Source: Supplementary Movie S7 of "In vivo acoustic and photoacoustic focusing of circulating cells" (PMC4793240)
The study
The authors apply acoustic forces, made by ultrasound or by laser-induced (photoacoustic) waves, to cells circulating in blood and lymph vessels of living, anaesthetised mice, and test how these forces act on the flow. The longer aim is counting circulating cells without drawing blood.

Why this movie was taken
It is part of the in vivo ultrasound tests in the ear, mostly done in nude mice. It shows a blood microvessel by optical transmission imaging, apparently in colour, with no stain mentioned; red is taken to be the blood itself. Vessels of this experiment are about 60 µm wide, typically 100–200 µm deep in the ear. Ultrasound is about 3 MHz. Single panel; printed text reads "Ultrasound off" or "Ultrasound on". The meaning of the blue-green arrow is not explained. No clock or scale bar is visible in the frames supplied; frame interval is not stated.

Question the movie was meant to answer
Does ultrasound change the blood stream within the vessel, and if so, where and how?

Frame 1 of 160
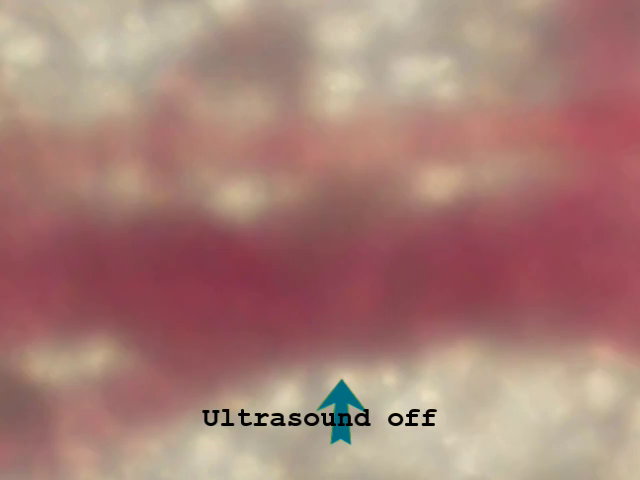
In this living mouse ear, a microvessel carries blood through the skin, and haemoglobin in its red cells supplies the contrast: the more red cells the light crosses, the darker the vessel. The broad trunk is joined by what look like branches at its ends, while a narrower, fainter vessel runs alongside, perhaps an arteriole paired with a venule, though one frame cannot settle this. Normally the heart's pressure drives the blood, shear concentrates deformable red cells toward the axis, and a thin plasma-rich layer remains at the endothelium.

The experiment asks whether sound can redistribute those cells. Red cells are denser and less compressible than plasma, so in a standing wave they are known to move toward pressure nodes. At 3 MHz, nodes lie roughly 250 µm apart in tissue, so a vessel about 60 µm wide would probably hold one at most.

With ultrasound off, the trunk is in its baseline state: red cells occupy nearly its full width, including opposite the arrow, with only mild unevenness in density and no distinct narrow core. Scattering in the overlying skin blurs the margins, hiding any thin plasma layer and individual cells. Flow speed and direction cannot be judged from a single frame.

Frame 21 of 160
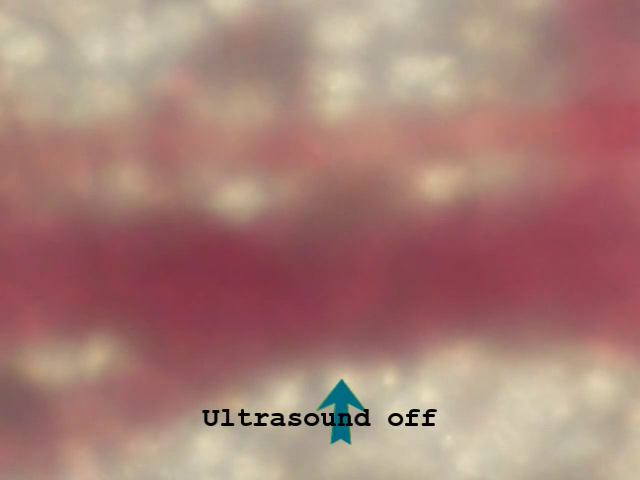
With the ultrasound still off, the trunk holds a steady baseline: red cells fill nearly its full width and its margins stay put, so there is no visible constriction, dilation or narrowing of the blood column. Faint mottling within the trunk shifts from frame to frame without building in any direction. It could be passing variation in red-cell density, but it is too weak to separate from image noise or to give flow direction. An unchanging blood column does not mean stopped blood, because cells leaving any segment are replaced by similar numbers arriving from upstream.

Opposite the arrow, the trunk is already slightly less dense between two darker stretches, with a brownish patch at its far margin that stays in place, probably overlying tissue or pigment. This unevenness precedes any sound, so only a clear departure from it after switch-on would count as an acoustic effect.

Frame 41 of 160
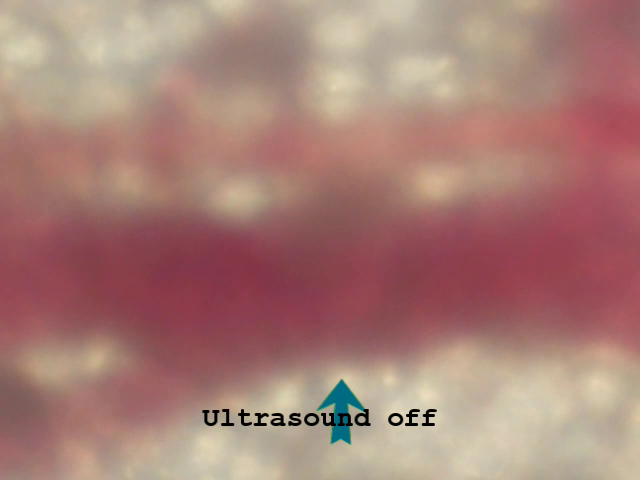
With no sound applied, the vessel did not visibly change: red cells still fill the trunk across its width, its margins hold, and the slightly thinner stretch opposite the arrow persists between its two denser neighbours. Inflow and outflow of red cells therefore appear balanced, with no sign of progressive packing or clearing.

The faint variation is most noticeable where the trunk meets the side branch, around the pale wedge of tissue between them. Streams with different haematocrits commonly meet or divide at such junctions, so small fluctuations in red-cell density would be plausible there. However, the shading comes and goes without travelling consistently, so it reveals neither flow direction nor whether the branch feeds or drains the trunk.

The steady margins also show no arteriolar-type vasomotion during this stretch, although slower cycles cannot be excluded without a known frame interval.

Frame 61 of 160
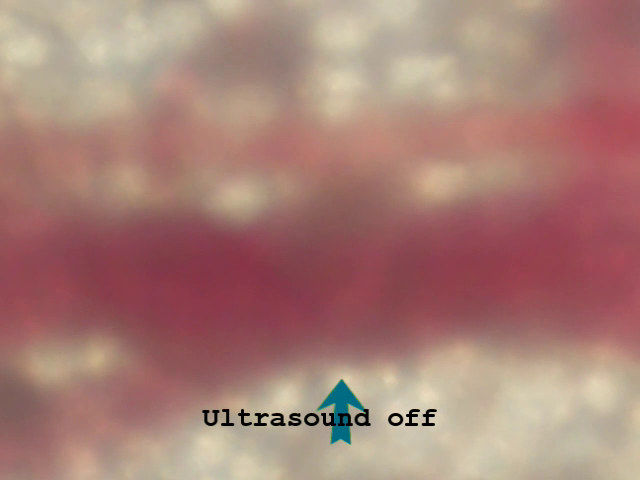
The red-cell column did not visibly change: with the ultrasound still off, blood fills the trunk between unchanged margins, and the thinner stretch opposite the arrow is no paler or narrower than before. Red cells have therefore shown no tendency to gather into a core, form a lasting plug or clear from the wall on their own throughout the baseline so far.

Slight shading still comes and goes near the junction with the side branch, without building up or travelling along the vessel. Small haematocrit fluctuations remain possible, but the flow direction is still unresolved. The tissue islands between the vessels also keep their shape and position, so breathing and pulse are not noticeably shifting the ear. That steadiness makes the vessel its own control: a sustained redistribution of blood beginning with the sound would be hard to attribute to spontaneous vessel behaviour or tissue movement.

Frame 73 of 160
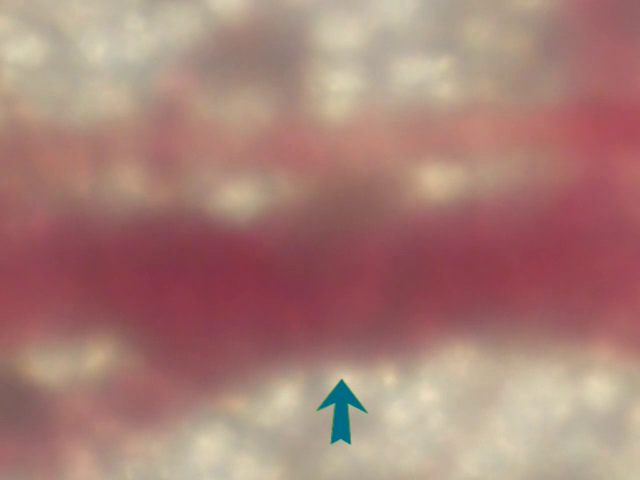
Red cells still fill the trunk from margin to margin, with no visible gathering into a core or clearing along the endothelium. The "off" caption has disappeared by the end of the interval, but no "on" caption has replaced it. The acoustic state is therefore unstated, and the removed text is not itself evidence that sound is acting on the blood.

The thinner stretch opposite the arrow looks marginally more even in the latest frame, but the difference is no larger than the earlier flicker, so it does not show that red cells have moved in. If the sound has already started, any force on the cells has not yet produced a visible redistribution. Acoustic drift would have to build up while flow keeps replacing the cells, so a short delay would be plausible. If the sound is still off, this is simply more baseline. The unchanged vessel margins and surrounding tissue also give no sign of constriction or of the ear being pushed.

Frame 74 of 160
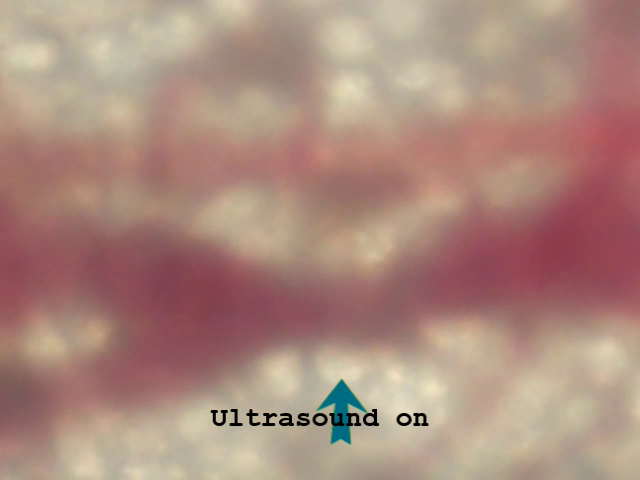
With the ultrasound labelled on, the red-cell column is sharply narrower opposite the arrow, at a little over half its baseline width, while staying broader on both sides. This far exceeds the earlier flicker. Most of the loss is along the margin away from the arrow, where pale tissue now shows through, so any focusing is off-centre.

Acoustic force may be drawing red cells toward a pressure node and leaving plasma at the edges. Yet the waist absorbs about a third less light than before, not more, as simple sideways packing would predict, and the flank away from the side-branch junction has paled too. Fewer cells therefore probably lie in the light path, through faster passage or flattening in depth. The tissue has also closed in on the trunk from both sides, on the arrow side by roughly a quarter of the trunk's baseline width. Gathering cells inside a rigid tube would not move its surroundings, so the vessel itself has probably narrowed in part, by compression, constriction or loss of filling.

The whole field changes within one frame, between two steady stretches, so this is probably a cut between recordings. The speed of response is unseen, and a change in how the ear was held or focused cannot be excluded.

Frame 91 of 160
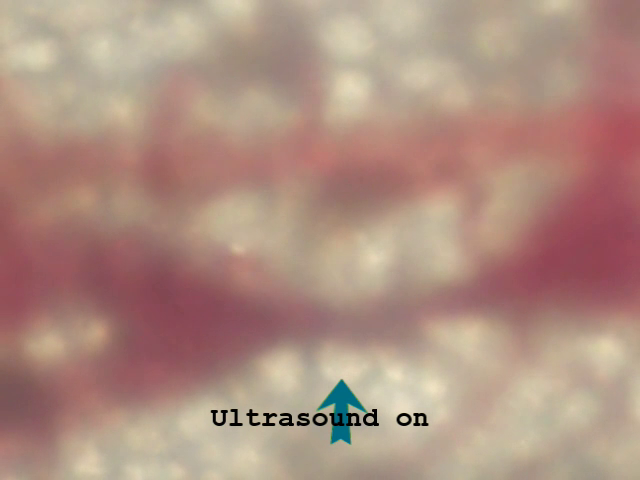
The red-cell column keeps narrowing and paling opposite the arrow while the ultrasound stays on. Over the first 14 labelled frames its far margin retreats stepwise while the margin next to the arrow stays put, light absorption at the waist falls by about a fifth, and blood withdraws from a broad wedge at the side-branch junction, exposing pale tissue and a fine, vessel-like strand. Tissue landmarks hold still throughout, so refocusing or bulk displacement cannot explain this phase well.

At frame 88 the pattern changes within one frame: blood is back over much of the wedge, the other flank is abruptly paler, and the waist is a little thinner. With the tissue in place, this is probably a cut rather than a sudden refilling. Blood then withdraws from the wedge again, and the waist ends at roughly two-thirds to three-quarters of its width at switch-on.

Red cells may be driven toward the near side, as expected if a pressure node lies off the vessel axis. However, neither flank becomes denser than at baseline, so the missing cells are not visibly packed there. They may be passing through faster, or the lumen may be shrinking through local compression or constriction. With the wall unmarked and speed unresolved, focusing of the blood and narrowing of the vessel remain inseparable.

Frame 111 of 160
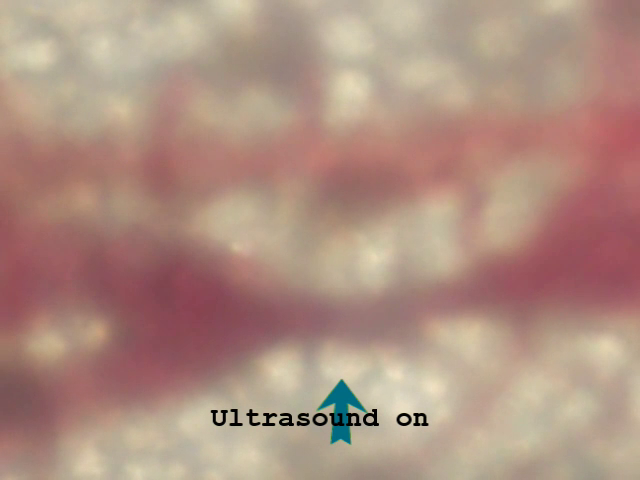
Over the first four frames of this interval the junction-side trunk pales and blood finishes clearing from the tissue wedge, while the opposite flank grows denser and its taper toward the arrow sharpens. The waist stays narrow, off-centre and faintly coloured, perhaps slightly fuller than before. Such a pairing would fit cells held back at the waist if the darkening flank is upstream and the other side drains unreplaced. Blood displaced from one side of a flattening lumen would look similar, and no cell motion is visible to decide. The darkening flank remains less dense than it was with the sound off, so this is not packing beyond the baseline.

Nothing after that adds new physiology. The same eight frames, 88 to 95, are shown again as frames 96 to 103 and once more as 104 to 111, so the blood that seems to return to the wedge at each restart is the clip beginning again and not a pulsing inflow. The interval therefore gives no evidence of cyclic refilling, of an open but fluctuating lumen, or of a waist held steady over time. Some blood still spans the waist, so the column is not visibly severed, though this does not prove that blood is passing.

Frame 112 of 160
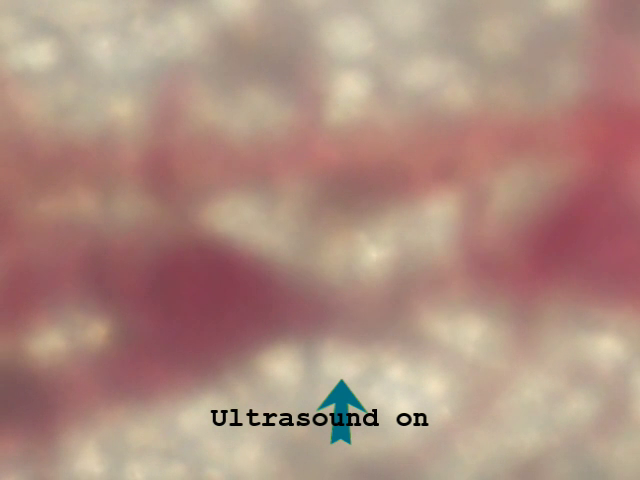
The red-cell column now has a different distribution in the same vessel. Opposite the arrow it is as faint as in the previous frame, but the pale, diffuse stretch reaches further toward the side-branch junction, so the narrow waist loses its clear outline there. On the other side, the flank is denser and fuller, ending in a sharp taper near the arrow, while the junction-side trunk keeps a dense core only farther back.

The fuller flank is still somewhat paler than it was with the sound off, so it shows blood restored beside a depleted gap and not cells packed beyond the normal density. Cells held back while plasma passes, or a lumen flattened in depth so that little blood lies in the light path, could both produce this. The haze is broader than the former waist, so sideways focusing into a narrow stream explains this stage poorly. Faint colour remains, so complete blockage is unproven, and the denser flank may or may not be upstream.

Tissue landmarks stay almost in place, but the switch takes one frame after a stretch of repeated footage, so it is almost certainly a cut. Neither its speed nor how one state led to the other can be read.

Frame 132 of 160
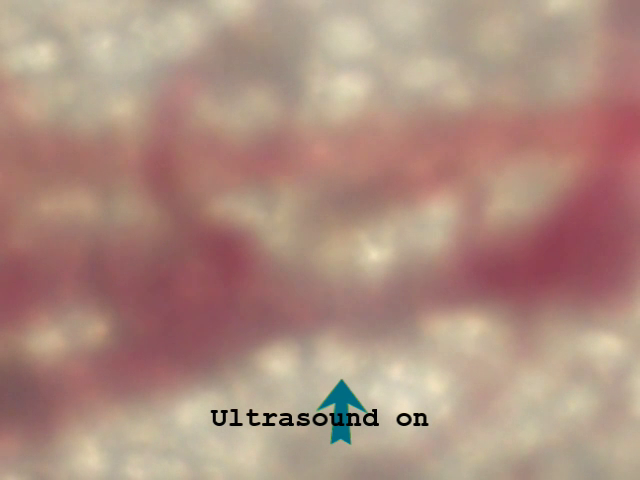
Blood on the two sides of the depleted stretch is redistributing while the ultrasound stays on. On the junction side, the dense red-cell column wavers and then advances toward the arrow as a blunt tongue, recovering close to its density before the sound; its wedge-side margin sharpens mid-interval before blood spreads slightly back. The opposite flank, so dense at first, pales late on and loses its sharp taper; its densest blood now lies where a thin curved vessel meets the trunk, and that vessel has become more distinct.

The waist stays pale and hazy, so neither flank has refilled it to baseline. Red cells may be held up on the junction side while the other flank thins by outflow or dilution, perhaps with blood exchanged through the curved vessel, although its flow direction is unseen. Changing plasma content or vessel depth could also explain these shifts, and focusing and wall compression remain unseparated. This stretch runs without a jump, so the redistribution is gradual and belongs to the tissue and not to editing.

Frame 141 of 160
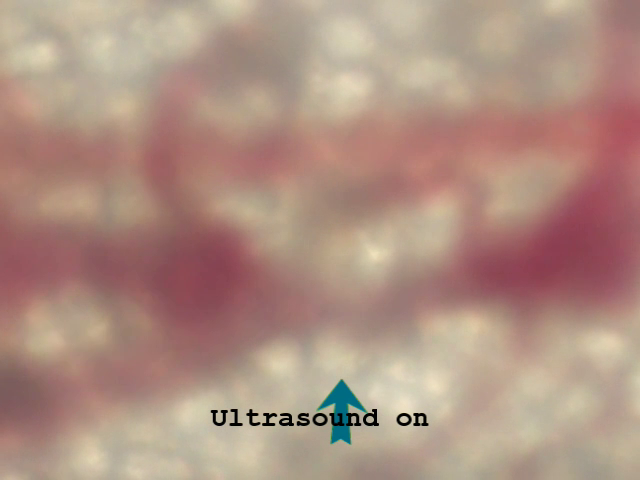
Red cells on the flank with the curved vessel are drawing into a compact, rounded mass. The dense patch at that vessel's mouth first spreads across the trunk. Blood then withdraws from the margin nearer the arrow, and the limb of the vessel passing that side of the pale tissue island loses about a third of its colour, so the island looks larger. The limb on its other side keeps its blood and becomes a clearer band leading to the mass. My earlier reading of simple thinning on this flank is therefore incomplete: cells are also being regrouped locally.

The mass is no denser than this part of the trunk was with the sound off, so it stands out mainly because blood around it has cleared. Acoustic trapping would fit such a cluster beside a cleared zone. So would inflow through the curved vessel or the remaining limb, stalling against a resistant waist while the other limb carries mostly plasma or empties. Which vessel feeds the mass remains unseen, and partial wall collapse is still possible.

The waist fades further, to its faintest so far, and the junction-side column holds its blunt, dense front almost unchanged, so the two flanks are not behaving symmetrically.

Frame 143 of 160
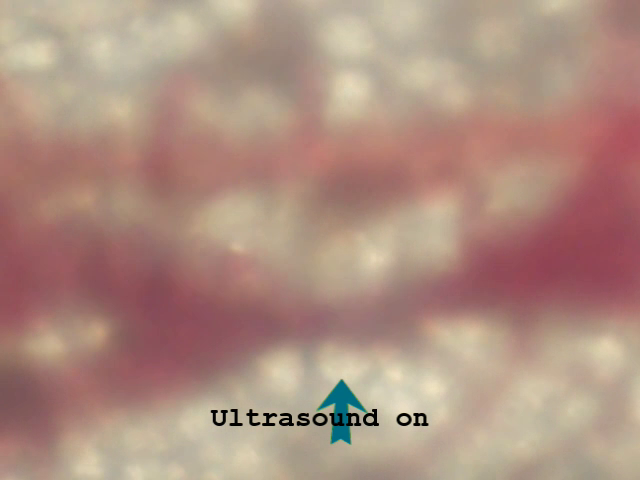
No new change in the blood is shown here. The first frame of the interval, 142, repeats the one before it, so the compact mass, cleared limb and faint waist are simply held. Frame 143 is then the same picture as frame 88, from the earlier clip: a broad wedge of blood on the flank with the curved vessel, tapering into a narrow, off-centre waist that joins the junction-side column.

The red cells have therefore not been seen to resume a continuous column, and the compact mass has not been seen to break up or be swept away. The movie leaves that state at its last real frame, with the flank still regrouped and the waist at its faintest. What happened to the mass, and whether the waist ever reopened while the sound continued, is unknown. The apparent recovery cannot be counted as release from acoustic holding or as re-expansion of a flattened lumen.

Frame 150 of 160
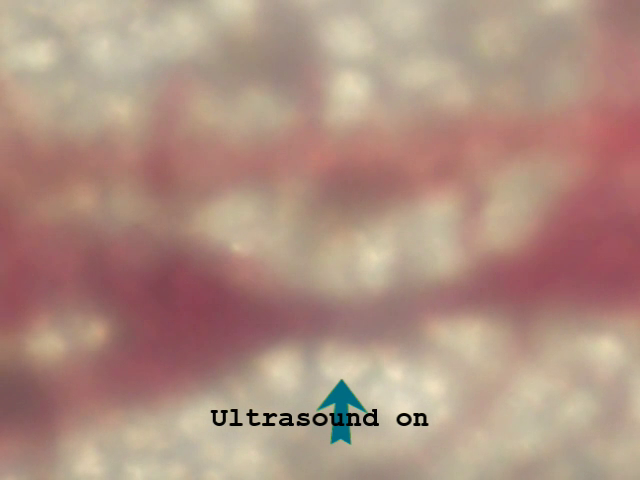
The red cells do nothing new in this interval, because frames 144 to 150 replay frames 89 to 95. The same gradual shift is seen again: the junction-side trunk pales and blood withdraws stepwise from the tissue wedge, exposing the fine strand, while the opposite flank darkens into a taper reaching the arrow. The waist stays narrow, off-centre and faintly continuous.

The shift itself is real, since it builds over consecutive frames of one clip, and it still fits cells held back at the waist if the darkening flank is upstream, or blood displaced from one side of a compressed lumen. Its return here is not a second occurrence, so it does not support repeated holding and release. It also cannot follow from the compact mass shown just before, because the footage was taken earlier or separately.

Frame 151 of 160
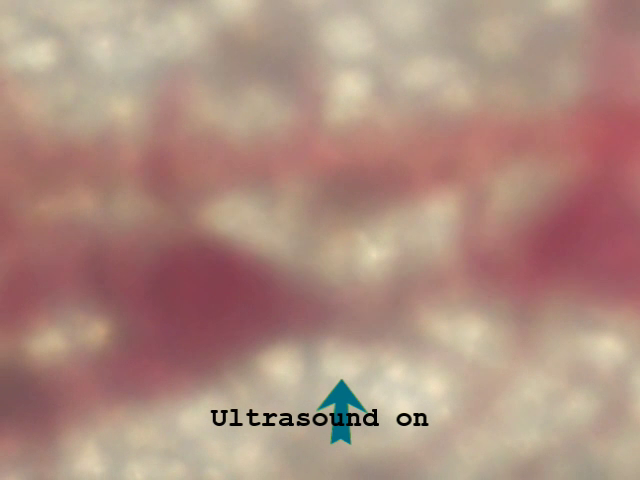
The red-cell column appears to change abruptly again, but frame 151 is the same picture as frame 112: a pale, diffuse stretch on the junction side of the arrow, a fuller flank with a sharp taper on the side of the curved vessel, and a dense core set well back on the junction side, with blood over part of the tissue wedge.

The switch is a cut back to that earlier clip, so it is not a second loss of a clear column and not an independent recurrence. The state it shows keeps its earlier reading: red cells held on either side of a depleted stretch, or blood displaced both ways from a flattening lumen, with faint colour leaving complete blockage unproven. One observation of this state cannot show that it is unstable or that it comes and goes.

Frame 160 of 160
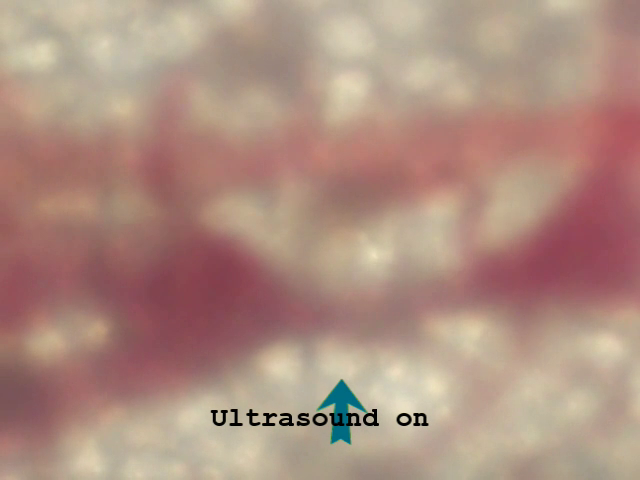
The red cells repeat the movement already shown from frame 113 onward, because these frames replay that clip up to frame 121; one frame is held twice near the end. As before, the junction-side core extends toward the arrow as a dense tongue and blood clears from the tissue wedge, leaving a sharp margin and exposing the fine strand. On the opposite flank the taper loosens slightly, while dense blood remains near the mouth of the curved vessel. The waist does not fill.

This adds no second cycle, so a recurring hold-and-shift behaviour is not shown. The advancing front may mean supply from the junction side, but a moving boundary is not cell velocity, and backflow would look similar.

Overall, the blood column departs strongly from baseline opposite the arrow in every distinct clip labelled ultrasound on. No part of the trunk becomes clearly denser than before the sound, and tissue on both sides lies closer to it, so some narrowing or emptying of the vessel is likely alongside any acoustic gathering of cells. The two remain unseparated, and with no later off-period shown, reversibility is untested.

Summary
Pressure-driven flow normally keeps this ear microvessel filled with red cells, whose haemoglobin makes the blood visible. With the ultrasound off, blood filled the trunk steadily; the last frame before switch-on (73), unlabelled, looked the same. Times are frame numbers only, since the frame interval is unknown.

At the first labelled "on" frame (74), the column was a little over half its baseline width opposite the arrow and absorbed about a third less light there, and tissue on both sides lay closer to the trunk. The waist thinned and paled further to frame 87. A second clip (88–95) shows a thin waist, with the junction side fading while the other flank darkens. A third (112–141) shows a hazy gap; blood shifts gradually between the flanks, one limb beside the tissue island fades, and a compact mass remains on that flank by 141.

The rest is replay: 96–103, 104–111 and 143–150 repeat 88–95, and 151–160 repeat 112–121. The jumps at 74, 88 and 112 are probably cuts, so how one clip leads to the next is uncertain.

Acoustic force probably holds or diverts red cells, narrows or flattens the lumen, or both.

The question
The movie answers this partly. The blood column changes strongly in all labelled ultrasound footage, chiefly opposite the arrow: frames 1–73 show a full trunk, 74–95 an off-centre, narrowing waist, and 112–141 a depleted stretch between unequal flanks. No recovery of the column and no second cycle is shown, because the footage that suggests them is repeated.

How it happens is unresolved. Acoustic focusing or trapping fits the off-centre waist, but no part of the trunk becomes clearly denser than before the sound, as packing would predict. The inward shift of tissue at frame 74 favours some compression, constriction or emptying of the vessel, although a change in how the ear was held or focused between recordings could contribute. The wall is unmarked, flow speed and direction cannot be read, no later off-period tests reversibility, and one vessel without a sham control cannot firmly establish cause.

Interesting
First, the narrower parallel vessel keeps its blood while the trunk narrows; its average light absorption barely changes (frames 73, 95, 141). It may lie away from the strongest field, or resist compression better, as an arteriole beside a venule would. Confidence is moderate to high for the observation, low for the cause. Mapping the acoustic field and labelling arteriolar smooth muscle would test this.

Second, the curved vessel joining the trunk becomes more distinct during one continuous clip while the waist stays depleted (frames 112–132), and a compact mass of blood then gathers at its mouth as a neighbouring limb fades (132–141). Blood may be diverted through it. Confidence is moderate for the change, low for the diversion. Sparse fluorescent red cells filmed at high speed would show direction and flux.

Third, the waist pales as it narrows, and the flanks fill and fade in opposite senses within single clips (88–95, 112–132). This could be holding and draining of cells on either side of an obstruction, or blood displaced by a flattening lumen. Confidence is low. Labelling plasma, red cells and endothelium together, with uncut on–off cycles, would separate these.

